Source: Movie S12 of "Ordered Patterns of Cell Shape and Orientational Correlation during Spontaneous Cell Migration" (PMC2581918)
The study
The authors film single Dictyostelium discoideum cells moving without any chemoattractant, in the vegetative (fed) or starved state. They trace the cell outline over time, measure the distance from the centroid to the edge in every direction, and compare wild-type cells with cells in which PI3-kinase (PI3K) and/or the phosphatase PTEN is missing or inhibited.

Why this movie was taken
It is the example of a starved cell of the pi3k1/2 null mutant (AX-3 background), which lacks two PI3K genes. Starved cells were kept without nutrient for 6 to 7 h. The methods say that cells of this mutant were covered with a 1.0% agarose sheet to stop them detaching. Single panel, phase contrast, 20x objective, no fluorescent marker described for this movie. The methods give one image per second; the file has 500 frames. No clock or scale bar is visible in the two frames checked.

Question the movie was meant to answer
How do the outline of a starved cell without these two PI3Ks and its position change over time when there is no external cue?

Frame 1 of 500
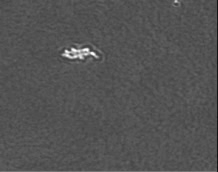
This starved amoeba is already elongated, with its cell body roughly three times as long as it is wide. It therefore has a long axis without any chemoattractant, as is typical of Dictyostelium after 6 to 7 h without food, when cells become more polarised and prepare to aggregate. One end narrows into a thin, bent extension and the sides carry short bumps, which are probably small pseudopods or folds; the phase halo blurs the true edge. A single frame cannot tell which end is the front.

Such a cell crawls by polymerising branched actin under the membrane to push out pseudopods, while myosin II contracts the rear and sides. In wild-type cells, PI3K makes PIP3 at protruding regions and PTEN removes it elsewhere, and patches of PIP3 help to bias where actin assembles. This mutant lacks two PI3K genes, so PIP3 production should be low, though other PI3Ks remain and parallel pathways such as Ras, TORC2 and PLA2 can also support protrusion.

The test is whether the cell can still organise its protrusions and turn them into displacement. The agarose sheet flattens it and may itself affect its shape. Only one other object, at the field's edge, is visible, so contact with neighbours is not shaping it now.

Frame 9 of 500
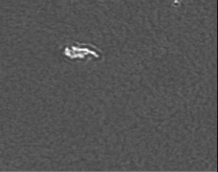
The cell is reshaping faster than it is travelling: over about 8 s it pulls in the pointed tip opposite the thin extension. That end becomes shorter, blunter and wider, and its corner on one flank shifts slightly outward. A small bump on the other flank also flattens, while the tip of the thin extension stays almost in place. The cell therefore shortens mainly from one end, with little net displacement.

Myosin II contraction and local loss of actin support probably draw the tip and bump back, and the displaced cytoplasm, perhaps with new actin assembly, may widen the blunt end. The stationary extension could be an adhering tail or a stalled pseudopod, so front and rear remain undecided: the blunt end may be a retracting rear or a front swapping one protrusion for another.

The fading bump suggests that at least this one was a transient protrusion. Edge remodelling within seconds evidently continues without these two PI3Ks, but directed movement is not yet shown.

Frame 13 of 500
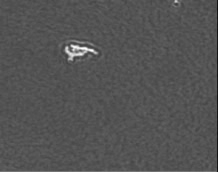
The cell slips sideways as a whole and then throws out a protrusion from the flank it is leaving. Over about 4 s both flanks and the tip of the thin extension move together, by roughly a seventh of the body's width, while the neighbouring object stays put. Body and extension moving together, with no protrusion on the leading flank, suggest that the cell partly let go of the surface and was pulled or slid across; the extension is therefore not a firmly anchored tail.

The slip is already under way when, within about one second, a knob roughly half as long as the body is wide appears beside the blunt end, on the trailing flank. It then barely grows. Its tip passes the old edge, so it is not merely an anchor exposed as the body withdraws.

Such a burst followed by a pause seems fast for steady actin-driven extension and could be a bleb, where cortical pressure pushes out membrane that has come loose from the cortex. Dictyostelium prefer blebs under stiff agarose (PMC7007555), and cut fragments of PI3K-null cells bleb more often than wild-type ones (PMC4552846). A pseudopod coming into focus is also possible. Protrusion and body motion point in opposite directions here, so this is not yet crawling.

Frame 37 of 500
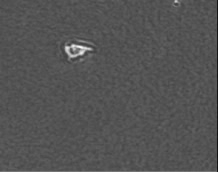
The cell first withdraws the thin extension and then partly regrows it, so its long axis shortens without net travel. Over about 12 to 16 s the tip pulls back toward the body, and a small side spur appears beside it for several seconds before merging back. The same end then lengthens again as a straighter point, recovering less than half of what it lost. The blunt end hardly moves, so contraction here did not push it forward.

The lateral knob lasts at least 12 s, then shrinks to a faint remnant while the flank around its base bulges slightly outward. Part of it was probably withdrawn and part absorbed by the body. Its lifetime does not separate a bleb from a stalled pseudopod.

Regrowth argues against the thin end being only a passive tail. Both regions can apparently protrude, and myosin II probably drives the withdrawals. Without a lasting dominant front, this mutant is remodelling in place so far, but one cell cannot tie that to PI3K loss.

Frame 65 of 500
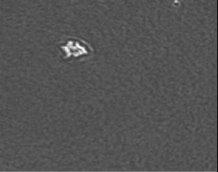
The cell loses its single long extension and redistributes protrusive activity around its edge. Over about 14 s the thin end bends and withdraws, a short bump appears briefly on the flank beside it, and the body becomes compact with several small bumps. The partial regrowth described earlier was therefore not sustained. Myosin II contraction and actin disassembly probably drive this collapse, returning membrane and cytoplasm to the body.

The cell then lengthens slightly again from both ends. The formerly thin end becomes a broad wedge, while the opposite, blunt end first grows one small point and, in the last 5 s or so, a second beside it. The upper of this pair clearly passes the old edge, so it is new outgrowth; the margin between them is concave, perhaps because it is contracting or being drawn in.

Paired projections suggest competing pseudopods, although retraction fibres could contribute. The body stays nearly in place, as expected if opposing protrusions cancel and no front dominates.

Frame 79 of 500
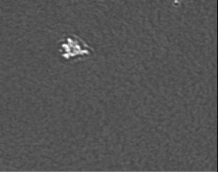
The cell spreads its blunt end and narrows the opposite one, becoming roughly triangular without travelling. In the first 5 to 7 s, the wedge sends its tip slightly outward as a point. The flank beside it then draws inward, leaving a short finger, so this shape comes from both a small extension and withdrawal of the side, probably by myosin II contraction.

At the blunt end, the two points are unequal: the upper one shortens and rounds off, while the lower one thickens and pushes outward. The bump on the adjoining flank also lengthens, widening this end. A tiny spot persists in the gap between the pair from about 7 s on; it may be a small projection or retraction fibre, or only a phase effect.

Several lobes at one end and a narrow opposite end could be the start of a front and tail. However, the lobes point apart and the narrow end has just extended, so polarity remains unsettled.

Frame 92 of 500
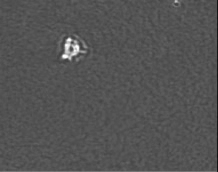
The cell draws in from both ends and rounds up rather than committing to a front. Over about 13 s, the narrow end's broad base drains into the body, leaving a thin strand whose tip retreats only slightly. Withdrawal around a nearly fixed tip suggests that the tip is still attached, so the strand is probably a retraction fibre or a thin tail. The finger now looks less like an advancing pseudopod, although it did extend earlier.

At the opposite end, the upper lobe merges into a smoother margin and the tiny spot beside it fades, as expected for a withdrawn projection. The lower lobe keeps its place as a rounded knob, and a small point emerges beside it from about 6 to 9 s on. Myosin II contraction probably gathers the cytoplasm inward while local actin assembly maintains or renews these projections. A dark centre appears as the body compacts; it could be a vacuole, the nucleus or a phase effect of greater thickness. The body centre barely moves, so the possible front and tail have not produced travel.

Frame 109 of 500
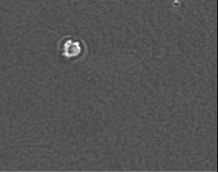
The cell completes its collapse into a compact, nearly round body, with both ends giving up their projections. The thin strand goes first, disappearing within about 3 s. Its tip probably detached and recoiled, although it could have thinned or lifted out of view. The body does not lurch toward the opposite end, so either the strand carried little tension or other adhesions held the cell.

The knob at the blunt end lasts about 8 s longer with a faint tip beyond it, then shortens mostly in the last 6 s or so, leaving one or two short stubs. The small points beside it also merge into a smoother margin. Cortical myosin II tension, no longer opposed by enough actin-driven protrusion or adhesion, probably rounds the cell.

A notch opens between two lobes on one flank late in the interval; the lobes barely pass the old edge, so the margin between them probably drew inward. The centre hardly moves: the possible front and tail have been erased without producing travel.

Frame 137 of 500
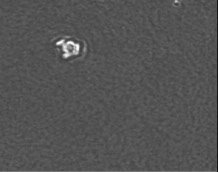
The cell breaks its rounded state by building a new arm at the corner between its former blunt end and the notched flank. A short point appears within about 5 s and pauses. It then lengthens into a thin spike, and over the last 14 s or so its tip swells and the whole arm thickens, leaving a narrow neck. The tip advances past the old edge, so this is real outgrowth. Growth this gradual suits actin assembly better than a single bleb; cytoplasm probably filled a slender projection, although a change of focus could exaggerate the thickening.

Meanwhile the old stubs are absorbed and a second lobe grows near them, while a thin flap, perhaps a ruffle, shows beyond the far flank for at least 4 s and is then withdrawn or merged.

Two protrusions now share one side, and the body shifts only slightly toward them. Rounding was thus a reversible pause, and the mutant can rebuild an asymmetric edge, but two splayed arms do not yet make one dominant front.

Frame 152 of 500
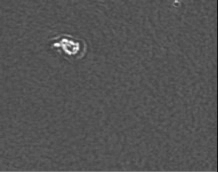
The cell settles the contest between its two arms: it withdraws the lower lobe and keeps the upper arm. The lobe shortens within about 5 s and is gone by about 8 s, leaving a smooth, slanting flank. Myosin II contraction and actin loss probably pull it in, returning membrane and cytoplasm to the body.

Over the same seconds, the body margin fills in around the arm's base, which becomes a rounded shoulder, while the outer part swings to point more directly away from the body and its tip advances slightly. Cytoplasm has probably flowed into the base, with actin assembly moving the tip. The reshaping then nearly stops for about 7 s, so the arm is held rather than steadily extended.

One protrusion is now dominant, and the body lengthens toward it. The opposite edge stays almost in place, however, so the rear has not followed and the cell has polarised its shape without yet travelling.

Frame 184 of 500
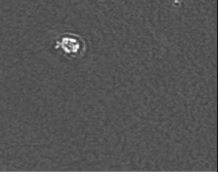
The cell extends its dominant arm once more, then dismantles it without following it. In the first 5 s or so the tip advances and bends toward the side of the withdrawn lobe, then holds for about 6 s as a slender arm. The shaft next narrows behind a swollen tip, until by about 21 s the knob looks almost separate from the body. It was probably still joined by a neck too thin to resolve, because a short spike and then a small forked stub remain there, closer to the body.

Draining of the shaft before the tip withdraws suggests cytoplasm was squeezed back, probably by myosin II contraction, while the tip stayed briefly adhered or kept some actin. The final fork may be renewed, weak protrusion or just remnants.

The body rounds again with its opposite edge fixed, so the arm's dominance was temporary. This second cycle of protrusion and collapse shows that the cell can build one leading arm but does not sustain it or turn it into travel here.

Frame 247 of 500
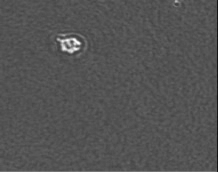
The cell spends most of this minute rounded up, making only small protrusions, then starts a third cycle of protrusion. The forked stub is absorbed within about 11 s, so it was a remnant or a failed pseudopod. A small lobe then bulges at one corner of the opposite end for about 15 s. A small point forms at the lower corner of the old arm side at about 18 s, shrinks, re-forms at about 42 s and is gone by about 53 s, leaving a smooth oval. Cortical myosin II tension probably holds this shape while local actin assembly keeps starting but stays too weak or brief.

Within the last 5 s or so, a short arm emerges from the upper corner of the old arm side, while the whole edge becomes bumpy and the opposite end forms two small lobes around a notch. Actin assembly has probably resumed at several places, though a bleb could also explain the arm's quick start. That side has produced a protrusion again, hinting at some local memory, but chance could do the same. The body centre has barely moved, so the mutant still cycles between extension and rounding without travelling.

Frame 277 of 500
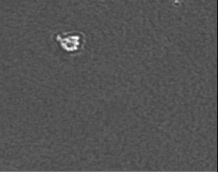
The cell now raises a second arm opposite the first, and its body shifts a little toward the flank between them. Over the first 10 s or so, the pointed lobe at the opposite end draws back while the adjoining corner pushes past the old edge as a short horn, probably through local actin assembly. That horn lasts about 10 s, then is absorbed into a broader, blunt lobe, leaving that end scalloped.

The first arm hardly lengthens: its tip swells and spreads sideways on a narrow neck. As before the earlier arm collapsed, the shaft may be draining around a tip that stays adhered, though renewed actin at the tip could also widen it.

Meanwhile the far flank smooths and draws in, probably by myosin II contraction, and the flank between the arms advances by a similar amount, roughly a tenth of the body's width. The neighbouring object stays put, so this is real but slight movement, and with arms at opposite corners it is not yet sustained travel.

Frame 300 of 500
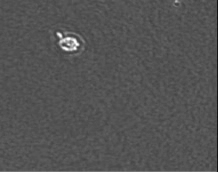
The cell replaces its old arm with a new one from almost the same place. In the first 4 s or so the swollen tip empties into a thin spike. The spike's end even reaches slightly farther out at about 8 to 10 s, then fades at about 12 to 15 s. An arm that thins without shortening has probably lost its cytoplasm before its tip; the end may still be attached, or a fine filopod-like thread may remain.

Meanwhile a small bump appears beside the spike's base by about 8 s, forming a brief fork, then thickens and lengthens. Actin assembly has probably restarted next to the failing arm; starved Dictyostelium make most pseudopods by splitting existing ones, and so do cells of this mutant type (PMC2668753). Over the last 4 to 8 s the new arm swings outward to nearly the old direction, its tip swollen on a narrow neck.

The horn and blunt lobe at the opposite end withdraw early, probably by myosin II contraction, leaving an oval body with short points there. The flanks largely keep the position gained just before, giving back only a small part of it, so the slight shift outlasts the arm that accompanied it. The site of protrusion persists better than any one arm, still without real travel.

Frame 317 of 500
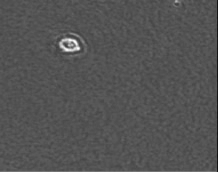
The cell gives up its replacement arm and rounds to a smooth oval, completing a third cycle of extension and collapse. Over about 11 s the arm thins from a swollen lobe to a weak spike, while its tip draws in only slightly and swings a little toward the flank. The remaining spike then disappears within about 3 s. Cytoplasm probably drains back under myosin II contraction before the tip lets go, although the last thread may simply be too thin to see. Renewed actin growth at this favoured site therefore did not make the arm last.

At the opposite end, a small faint spot stands just beyond the edge by about 8 s and fades by about 14 s. The two short points there then merge into one corner that reaches almost to that place. A thin projection that filled with cytoplasm would explain this, but a focus change could too.

As the arm collapses, both flanks slip back by about a fifteenth of the body's width, returning most of the small sideways shift gained while the cell had two arms. The body may have been held there partly by the arm's adhesion. Activity at the opposite end is too slight to call a new front.

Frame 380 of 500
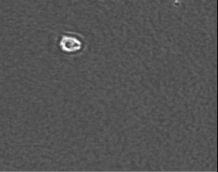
The cell stays nearly in place for this minute, replacing short protrusions without building a fourth long arm. Within about 2 s a small point appears at the end where the arms used to form, and by about 8 s another beside the merged corner; the second is gone by about 20 s. At the old arm end the point is followed by a bump at the upper corner and then by a short knob, each lasting around 10 s or less. A bump on one flank meanwhile persists, shifting slightly, for about 30 s before it is absorbed, as the body widens and rounds. Actin assembly probably keeps starting at scattered sites but stays too weak or brief to overcome cortical tension, presumably from myosin II.

In the last 11 s or so, the cell lengthens slightly again. The end that carried the merged corner tapers into a blunt wedge, and a corner appears at the old arm end. The wedge tip passes the recent rounded edge only slightly, so side contraction may shape it as much as new actin growth. Activity at both ends and a nearly fixed body again argue against a settled front; the favoured arm site is still active, but only as one of several.

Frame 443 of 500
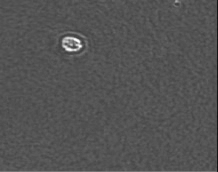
The cell builds a fourth arm from the old favoured corner and abandons it after about 25 s, while its body creeps the other way. By about 11 s a thin spike reaches roughly a fifth of a body length past that corner, so this is true outgrowth. From about 13 s its tip is swollen on a narrow neck and holds without advancing; it then thins, and the whole arm is gone by about 31 s. Local actin assembly probably started it, since it grew over several seconds. The swollen tip could be cytoplasm caught there as the neck drained, or cytoplasm just arriving.

The body margin at that end draws in while the arm forms, probably through myosin II contraction, and does not come back after it goes. Small points left there smooth away over about 20 s, giving an oval. At the other end the wedge blunts, the margin advances slightly, and a short point beside a notch is clear at the end.

The favoured site again makes an arm that fails to become a lasting front. Over the whole minute the oval shifts by about a fifteenth of its length away from that arm, so the arm behaves more like a tail, although the movement is very slight.

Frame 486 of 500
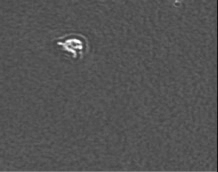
The cell moves out of its smooth oval and comes closer to a front-and-tail shape than for some time. Within about 14 s it grows a fifth thin projection at the old favoured end, first seen as a spot apparently detached from the body, then as a continuous spike. The tip soon stops advancing and only swings slightly as the spike thickens and the body tapers toward it. Cytoplasm probably fills a fine projection whose tip adheres, so this arm now resembles a tail.

At the opposite end, the short point swells into a knob but is gone by about 22 s. The adjoining flank then pushes outward, and over the last 14 s or so two prongs extend nearly half a body width. They may be separate pseudopods, or the sides of one thin, actin-driven lobe with a low-contrast interior.

The far flank draws in slightly, probably by myosin II contraction, so the body edges toward this new protrusion. That is better coordinated than before, but too brief and small to call migration.

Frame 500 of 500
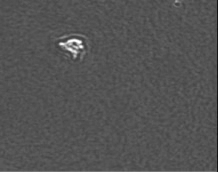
The cell ends the movie holding its front-and-tail shape, but the new protrusion has stalled instead of pulling the body along. Over about 14 s the two prongs lengthen only slightly. The one nearer the tail narrows as its base merges into the body edge, while the fainter one shifts outward, so they spread a little apart. Two diverging pseudopods, or the edges of one thin, widening lobe, would both fit; actin assembly probably continues only weakly.

At the opposite end, the tail becomes shorter and stouter, and its tip draws in slightly in the last 5 s or so. The tip is therefore no longer firmly held, and myosin II contraction probably pulls it in. The far flank and body centre stay almost fixed, so this is slight rear shortening, not travel.

Across the movie, this mutant repeatedly makes and withdraws protrusions, often from one favoured end, with little net movement. One agarose-covered cell cannot show that PI3K loss is the cause.

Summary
Dictyostelium crawls when actin-driven protrusion, adhesion and myosin II contraction are coordinated along one axis. In this movie the mutant cell makes protrusions repeatedly but seldom turns them into travel. It starts elongated (0 s), slips sideways as a whole at about 5 to 12 s, withdraws its long extension by about 50 s, spreads into a lobed triangle (79 s) and rounds up by 109 s. An arm then grows from one corner, dominates at about 152 s and collapses by 184 s. After a quieter minute, further arms arise at the same end at about 240, 290, 390 and 455 s, with rounding between them (317 s). Finally, a tapered tail lies opposite a flank bearing two prongs (500 s).

Small steps add up over the movie. The body centre moves about 0.6 of a rounded cell diameter from its start by 152 s, reaches about 0.75 at about 290 s, then creeps partly back to end about 0.4 diameters away. Part of the early shift comes from losing the long extension. From about 380 s the body creeps away from the arm end. The molecular causes are inferred, since nothing was labelled.

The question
Largely answered for this cell. Without an external cue, the outline alternates between elongated or lobed forms (frames 1, 79), one-armed forms (152, 247, 300) and compact ovals (109, 317), over tens of seconds to about two minutes. Protrusions compete, stall and withdraw. The centre never gets farther than about three quarters of a rounded diameter from its start in 500 s, so remodelling far exceeds displacement. In the companion movies, three starved wild-type cells moved about three to six cell diameters in 300 s, whereas a starved wild-type cell given the PI3K inhibitor LY294002 moved only about a quarter of one.

That contrast fits a role for PI3K but does not prove it: these are single cells, and agarose confinement may differ between them. In other work without an external cue, starved pi3k1/2-null cells in buffer split pseudopods and formed new ones at wild-type-like rates (PMC2668753). Loss of these two genes therefore need not stop protrusion; confinement or poor adhesion may contribute to the failure to travel.

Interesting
1. Arms return to one end after full rounding (about 120, 240, 290, 390 and 455 s). The cortex may retain a local memory, as in a model where recent pseudopod activity leaves that patch more excitable (PMC3310873). Confidence is moderate for the pattern and low for the cause. Test: map protrusion angles in many cells against a randomised model, with Ras and actin reporters.

2. Arms often thin behind a swollen or nearly fixed tip before vanishing (about 92, 172, 285 and 310 s), and late in the movie the body creeps away from the arm end. Tip adhesion may outlast the actin and cytoplasm in the shaft, so an arm meant as a front ends up like a tail. Confidence is moderate. Test: interference reflection imaging with actin and myosin II markers, and on less adhesive surfaces.

3. The fastest whole-body movement, at about 5 to 12 s, is a sideways slip, and a knob appears within one second on the flank being left. The slip suggests loss of adhesion; the knob may be a bleb, which agarose favours (PMC7007555) and which is more frequent in cut fragments of PI3K-null cells (PMC4552846). Confidence is high for the slip and low for its cause and for the bleb, since a focus change could mimic it. Test: faster imaging of membrane and cortical actin, with and without agarose or myosin II inhibition.

